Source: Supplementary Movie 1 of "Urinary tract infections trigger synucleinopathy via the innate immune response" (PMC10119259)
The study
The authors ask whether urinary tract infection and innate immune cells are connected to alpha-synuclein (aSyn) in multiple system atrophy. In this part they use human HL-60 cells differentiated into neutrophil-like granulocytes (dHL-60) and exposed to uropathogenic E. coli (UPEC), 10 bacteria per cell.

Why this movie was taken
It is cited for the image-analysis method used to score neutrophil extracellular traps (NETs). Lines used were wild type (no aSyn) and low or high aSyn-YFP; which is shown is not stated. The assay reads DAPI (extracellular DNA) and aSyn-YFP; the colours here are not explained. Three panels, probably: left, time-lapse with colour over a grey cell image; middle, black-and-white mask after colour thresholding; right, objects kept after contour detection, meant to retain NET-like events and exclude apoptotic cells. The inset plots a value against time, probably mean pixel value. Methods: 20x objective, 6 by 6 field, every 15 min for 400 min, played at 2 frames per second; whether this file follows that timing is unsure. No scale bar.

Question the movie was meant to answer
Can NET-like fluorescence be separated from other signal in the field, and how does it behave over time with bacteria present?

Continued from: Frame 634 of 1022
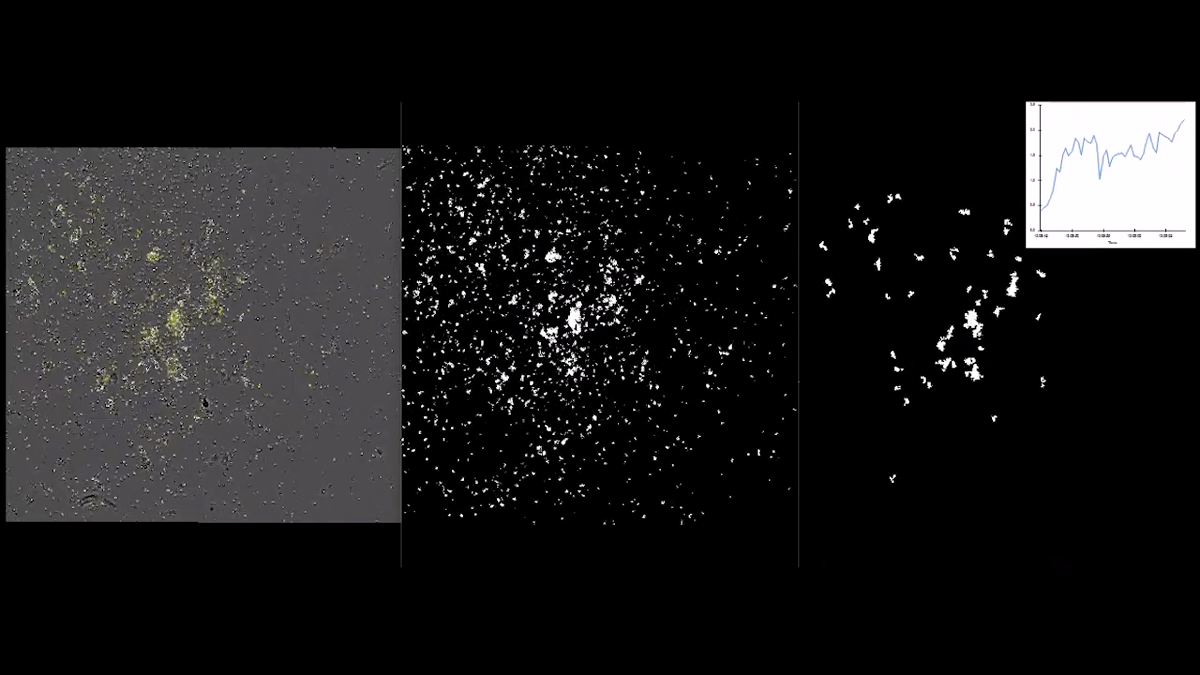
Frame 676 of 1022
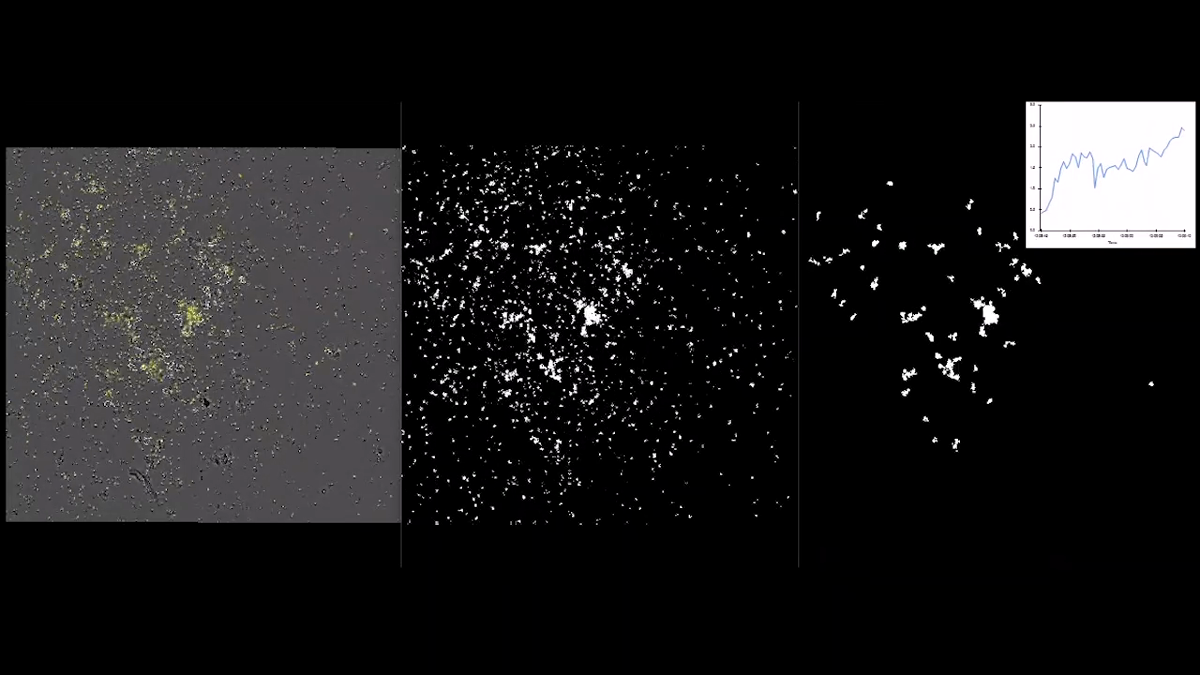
The granulocytes sustain one dominant focus in the middle of the core while overall clustering climbs further. The trace rises to roughly 30 percent above its early peak (its axis was rescaled again), with only a slight dip at the end. The central clump stays the largest through every step, broadening into a solid mass with a ragged fringe. It drifts by less than its own width toward the far side of the core, while the fixed mark below the core stays put. Cells joining one flank and leaving the other, or a sliding aggregate, would explain this better than an anchored web, though a mass held together by DNA could also move.

The far-side clump re-condenses after loosening, then comes apart again, which suggests a recurring gathering site. The compact clump above the core shrinks to a small group, and a loose group forms anew in the lower core.

The central clump's persistence makes it the best current NET candidate, but dense packing of fluorescent cells, perhaps around dying ones, would look the same.

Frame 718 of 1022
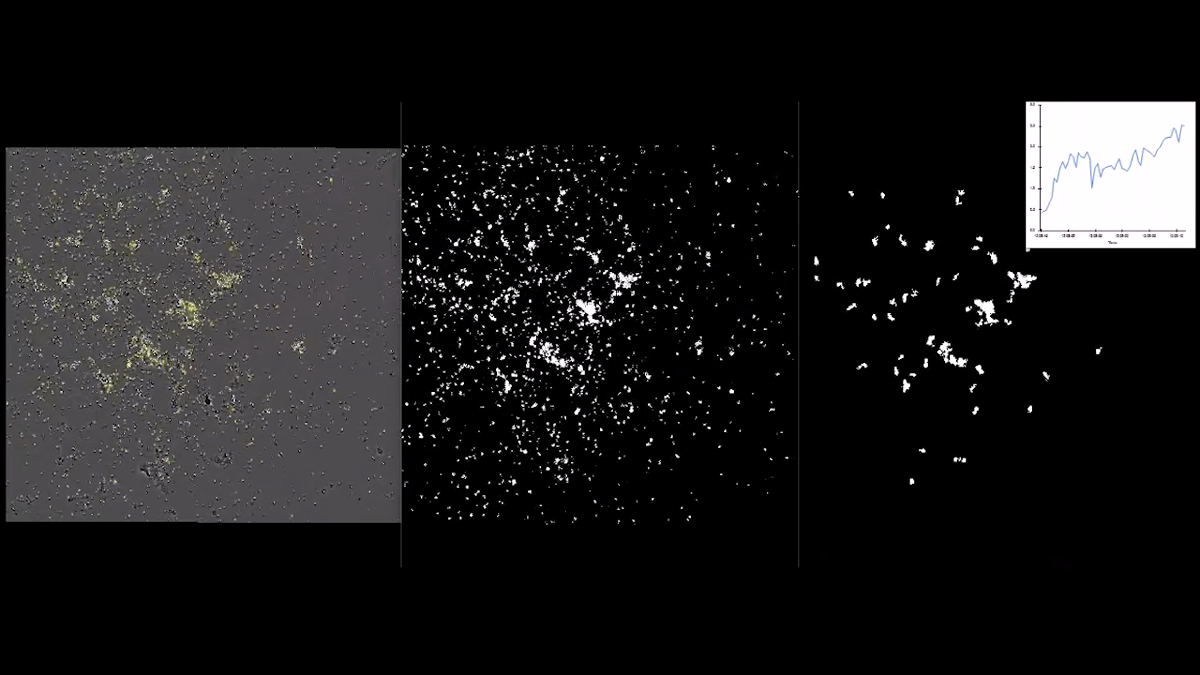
The granulocytes now spread their clustering over three neighbouring foci instead of one, without losing the total. The trace dips by about a seventh and returns to its high as the lower-core cells first condense, then gather into a broad, open group of cell-sized pieces, and finally thin into an elongated band. The far-side site, loose at the start, draws together again into a compact clump.

The central clump stays in place but shrinks, and gaps open in its lower part. Its earlier drift has not continued, so a steadily sliding aggregate is less likely than I suggested; cells joining and leaving around a fixed focus fit better. Sticky DNA, bacteria or dead cells could mark that focus, making it still the best NET candidate, though its ragged fraying resembles cells detaching.

Repeated condensation at the far-side site strengthens the case for a lasting local cue, probably attractants or trapped bacteria. The open lower-core group was retained as readily as the solid central mass, so the filter evidently accepts loose cell groupings.

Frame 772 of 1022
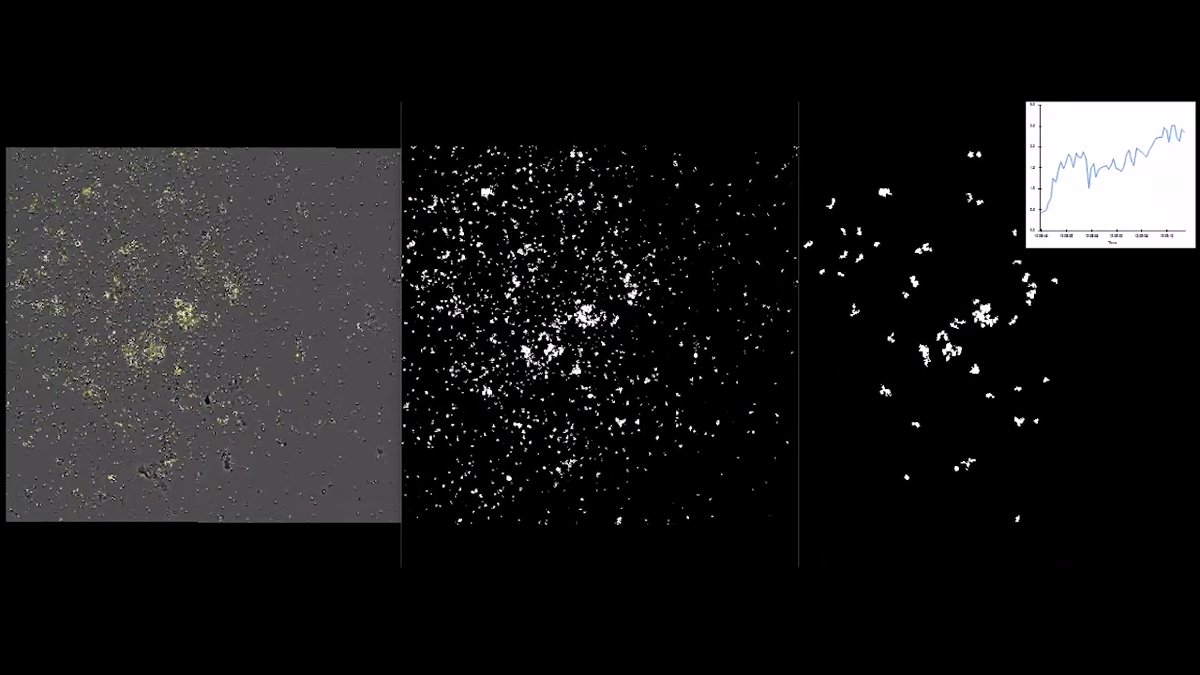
The granulocytes stop adding to their overall clustering and loosen within the same three foci, which hold their places. The trace falls by about a seventh from its high and recovers most of it, so the long climb has paused rather than reversed.

The central clump, which I called the best NET candidate, opens from a solid mass into a branched group, then a partial ring, then separate cell-sized pieces, before drawing together again. The lower-core band rounds up into an open group and then splits. The far-side clump steadily loses mass and ends as an arc of fragments, while a small compact clump appears at the upper left.

Loosening and regrouping within a few steps suits cells trafficking around lasting local cues, probably bacteria, dead cells or sticky DNA, and weakens the case for the central mass being one intact web. A hidden DNA anchor remains possible, since the sites outlast their shapes. The contour filter still retains these loosened groups, so retention alone does not identify NETs.

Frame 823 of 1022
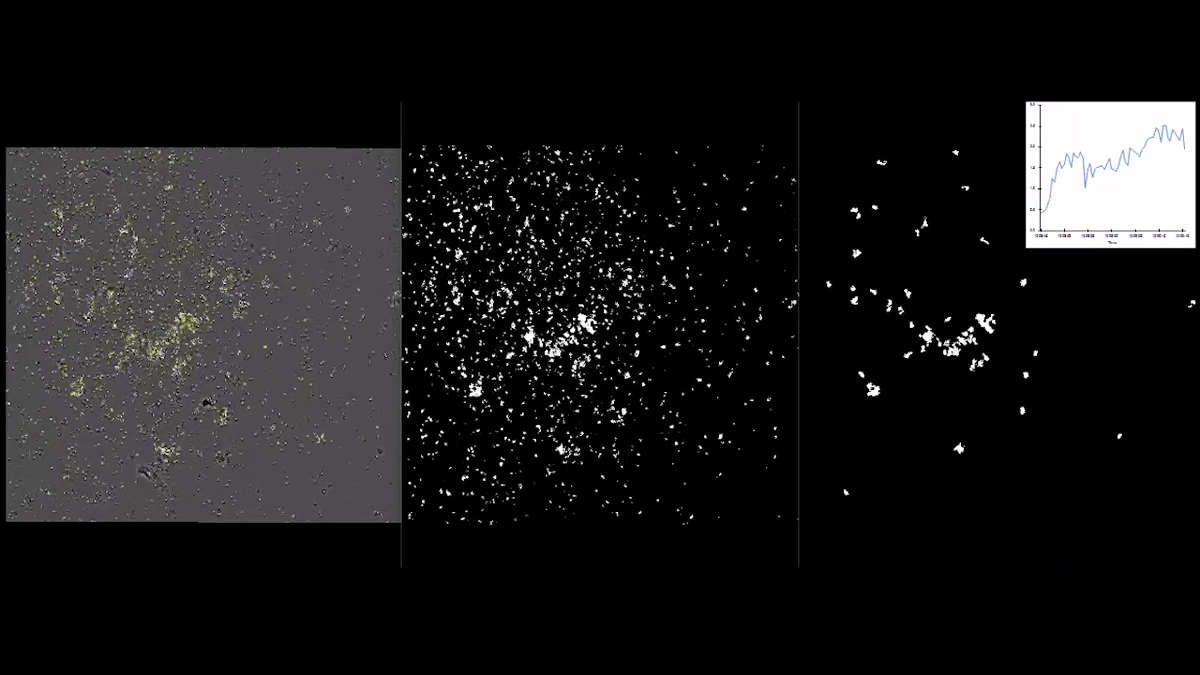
The granulocytes draw their clustering inward toward the middle and lower core while losing smaller groups elsewhere, and total signal then falls sharply. The trace stays just below its high until the last step, when it drops by about a fifth. The far-side arc briefly thickens, then dissolves to almost nothing, weakening my case for a lasting cue there, although that site has refilled before.

The central clump stays in place, tightens into a solid body and loosens again one step later. Lower-core fragments shift and then line up into a nearly continuous chain beneath it, while a small group at the lower left condenses into a compact clump that persists but shrinks.

Cells probably traffic between neighbouring attractant or sticky sites, and a DNA scaffold at the centre remains possible. Yet its rapid tightening and loosening favours reversible packing over a spreading NET. Because an earlier one-step drop mostly recovered, this one could be brief dispersal or a focus change.

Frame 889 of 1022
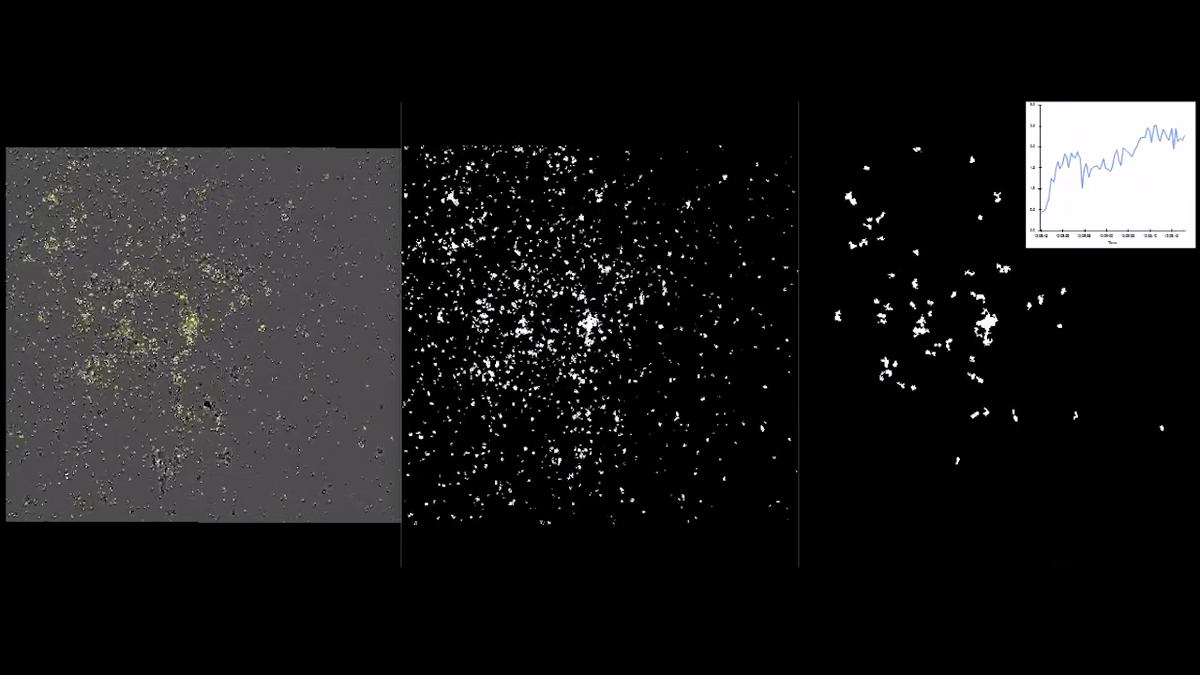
The granulocytes keep one dominant focus in the core while the smaller foci around it come apart, so the sharp drop I described did not begin a lasting dispersal. The trace rebounds at once, dips again briefly, then settles about a tenth below its high.

The lower-core chain breaks into scattered small groups, and the clump at its left end shrinks and loosens. The lower-left clump lasts several steps, opens into a ring and fragments. Retained objects therefore become more numerous but mostly smaller, including new groups toward the upper left.

The dominant clump barely moves as it changes from compact to elongated to a solid body with ragged arms. Its fixed position beside dissolving neighbours suggests a locally stronger cue or adhesion, probably bacteria, dead cells or sticky DNA, with cells joining and leaving its edges. This makes it the best NET candidate again, but its arms look like chains of cell-sized pieces, so DNA release remains unproven.

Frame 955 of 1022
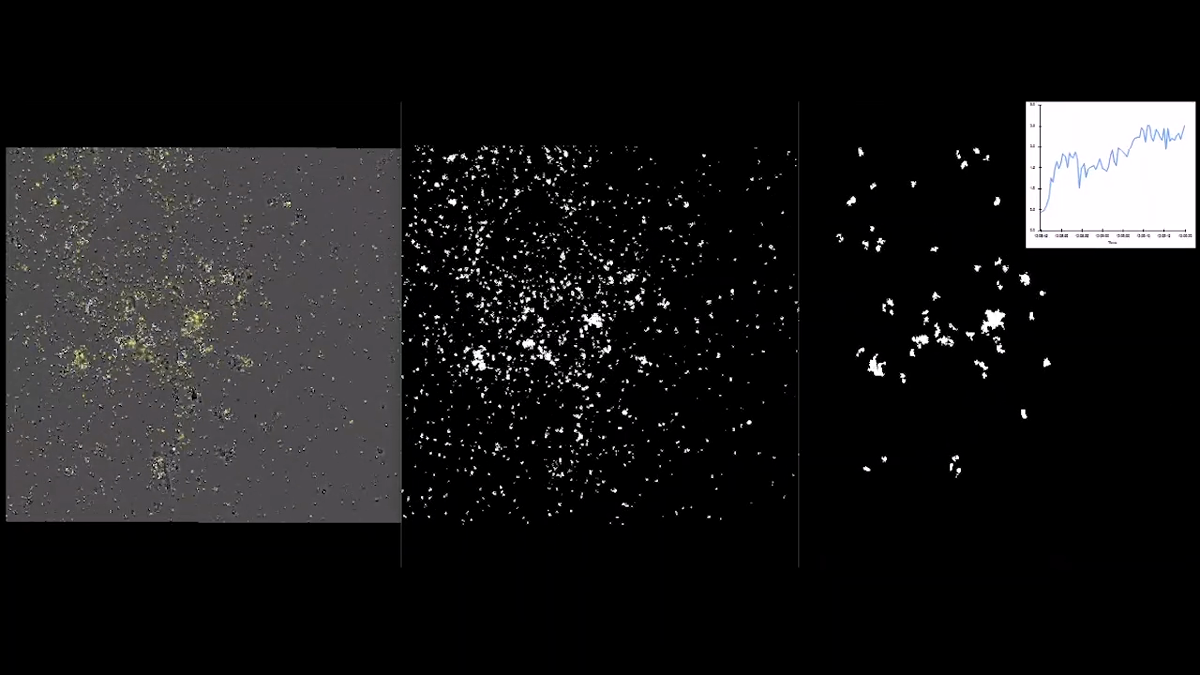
The granulocytes pull apart their dominant focus and then rebuild it at almost the same place, while a second focus re-forms at the lower left. The central clump, which I had again named the best NET candidate, thins to an arc of cell-sized pieces, breaks into a loose group, then regathers into a solid body within a few steps; that weakens the case for one intact web. The lower-left site, recently fragmented, grows stepwise into a ragged clump, and small groups line up between the two. In the mask, which runs ahead of the contour panel, the central clump is already smaller while lower-core groups condense.

The trace wavers, then climbs back close to its high, so clustering is renewed rather than declining. Repeated refilling of the same sites suggests lasting local cues, probably bacteria, dead cells or residual sticky DNA, that draw cells back. A small DNA anchor could survive inside, but the filter is scoring its changing cellular coat as readily as any NET.

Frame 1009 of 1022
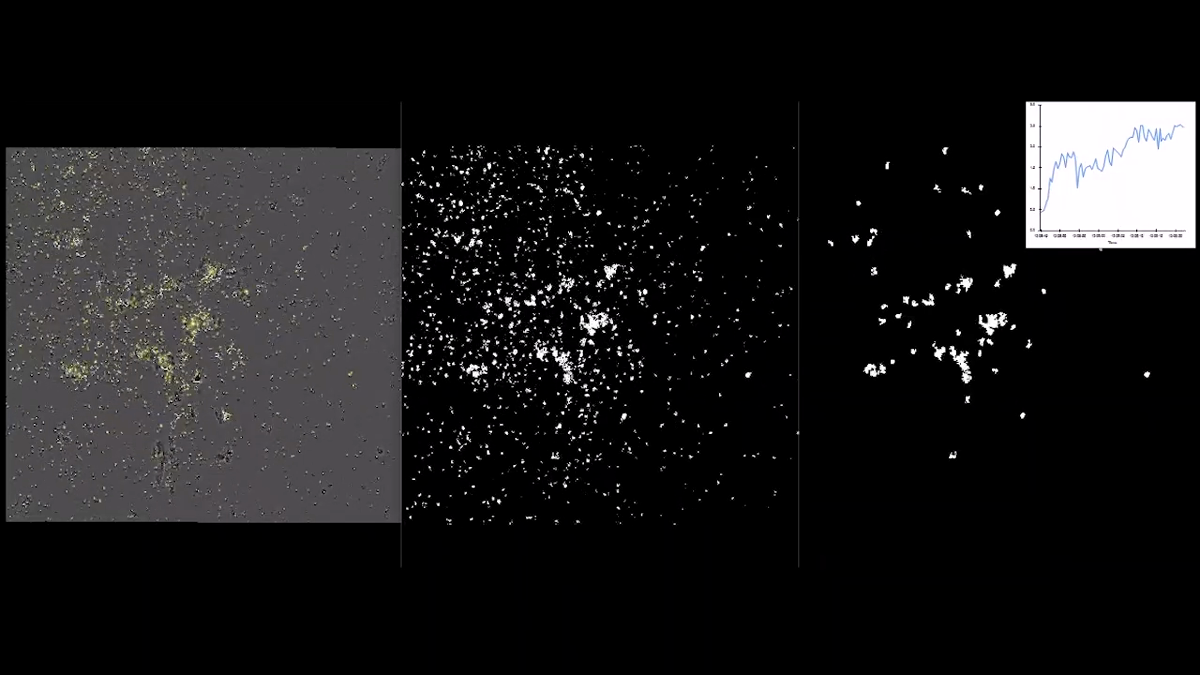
The granulocytes gather many small groups into a few larger foci, and overall clustering levels off at its high, roughly fivefold above the start. The central focus stays put but opens from a solid body into a thin arc, then a branched, gapped group, before filling in and fraying again. Small groups scattered along the upper core merge into two compact clumps, and lower-core groups join stepwise into an elongated mass rivalling the central one. The lower-left clump meanwhile shrinks, so my earlier picture of it as a renewed second focus did not last.

Recruitment toward lasting local cues, probably bacteria, dead cells or sticky DNA, still fits best. NETs could accumulate within these sites and add to the sustained signal, but no clump spreads into a stable, diffuse web. Near the end, the movie shows increased, continually reshuffled clustering; the filter removes isolated cells, yet cannot by itself distinguish NETs from packed cells.

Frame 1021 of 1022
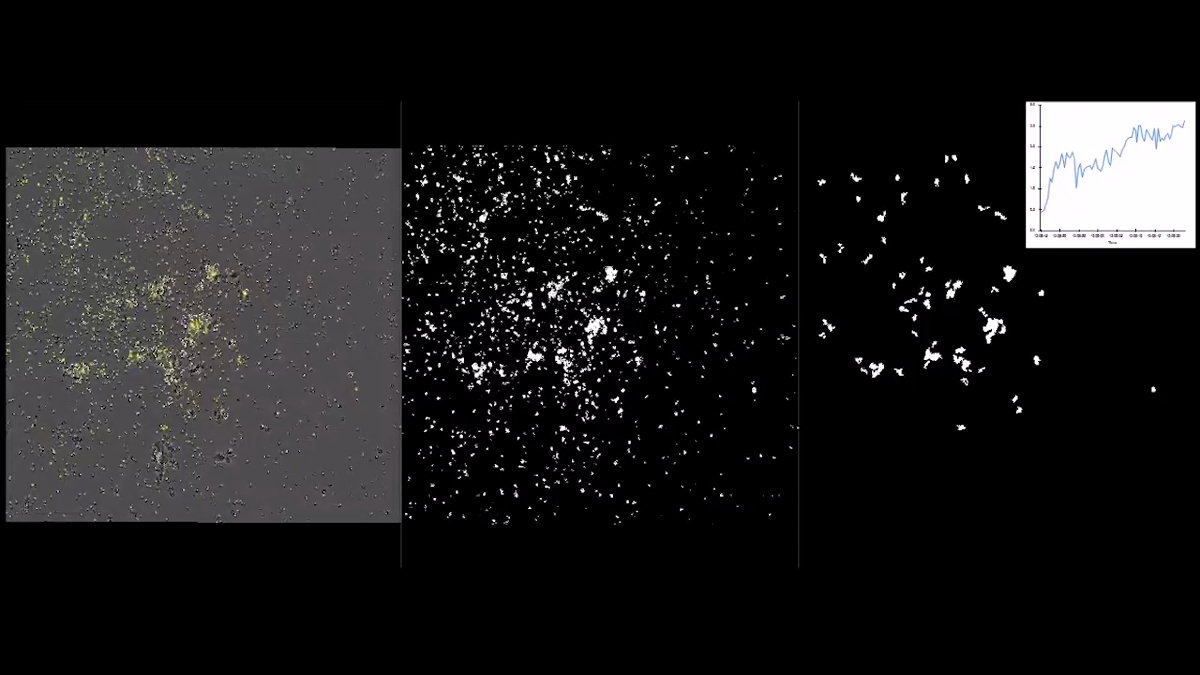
The granulocytes end the movie still redistributing: within a single step the elongated lower-core mass breaks into fragments, while the clump at the upper edge of the core, one of the two that had just merged, tightens into a compact, solid body. The other upper clump shrinks. The central focus keeps its place but bends into a hooked shape with a gap, and many small groups appear toward the upper left. The trace rises slightly to a new peak, so the levelling-off I described was only a pause.

A rising total while large clumps split suggests the signal is spread over many small groups, probably cells moving between cues from bacteria, dead cells or sticky DNA. NET release could contribute to the long rise, and the central site remains the likeliest place, but its shape has never held. The filter excludes isolated cells; separating NETs from aggregates would need confirmed extracellular DNA, ideally with elastase or citrullinated histone.

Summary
Neutrophil-like dHL-60 cells share the field with uropathogenic E. coli. In neutrophils generally, bacterial products and signals from activated or dying neighbours recruit more cells, and live bacteria can induce NETs [PMC5423591]; dHL-60 cells can swarm too [PMC7804120]. Here only clustering is clearly visible. At frame 1 the cells are mostly separate, with about a dozen small clusters retained. By frames 121–193 they gather into about forty clumps and the trace rises to a first plateau. Around frame 262 it drops by about 40 percent in one step, then largely recovers by frame 337. Isolated spots in the mask then fall by about a third by frame 418 and mostly stay low, although the cell image shows no matching loss of cells. Foci form, split and refill at steady overall clustering until about frame 454. A second climb through frames 634–676 coincides with a dominant central clump. From frame 718 to 1021 the total stays high, despite short dips, and ends more than fivefold above its start. Recruitment to local cues, probably bacteria, dead cells or sticky DNA, best explains this. Real times are uncertain because the file does not fit 15-minute steps over 400 minutes, and single cells cannot be followed between steps.

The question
Partly. The contour step separates clustered signal from isolated spots: the share of masked area retained rises from 6 percent at frame 1 to about 20 at the first peak and 31 at frame 1021. Retained objects are more fluorescent than their surroundings and hold one and a half to two times the local cell density. The mask itself is less specific: in the sparsely labelled outer region about half or more of the bright cells enter it at most times checked, mainly by brightness rather than visible fluorescence. The movie does not show that retained objects are NETs. Loose groups of cell-sized pieces pass the filter (frames 718, 823), and the central mass, the best candidate, repeatedly comes apart and regathers (frames 772, 955), as packed cells would. Aggregation alone could produce the rise. The signal's identity is unstated, and no bacteria-free control is shown, so neither DNA release nor dependence on bacteria can be judged.

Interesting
First, sites empty and refill. The central one is occupied from about frame 83 to 405, thins until about 579, then refills and lasts to the end. A place in the core holding a clump holds one again five steps later about 40 percent of the time, against 18 percent a short distance away. A lasting cue, such as trapped bacteria or a small DNA anchor, may outlive each cell cluster. I am fairly sure of the refilling but unsure of the cause. Single-cell tracking with labelled bacteria, a cell-impermeant DNA dye and DNase would test it.

Second, clustering collapses in one step near frame 262 and quickly recovers. Sharpness, brightness and total masked area do not change, so defocus or illumination is unlikely; a passing dispersal, from a lull in signalling or a gentle fluid disturbance, fits better. Replicate wells with and without leukotriene B4 receptor blockade would separate these.

Third, fluorescence and large clumps favour the initially crowded region, while many outlying cells show little signal (frames 1, 634, 1021). Crowding may promote activation, though uneven illumination, expression or bacterial density could do the same; my confidence is low. Seeding cells at several even densities, with flat-field correction and activation markers, would test it.

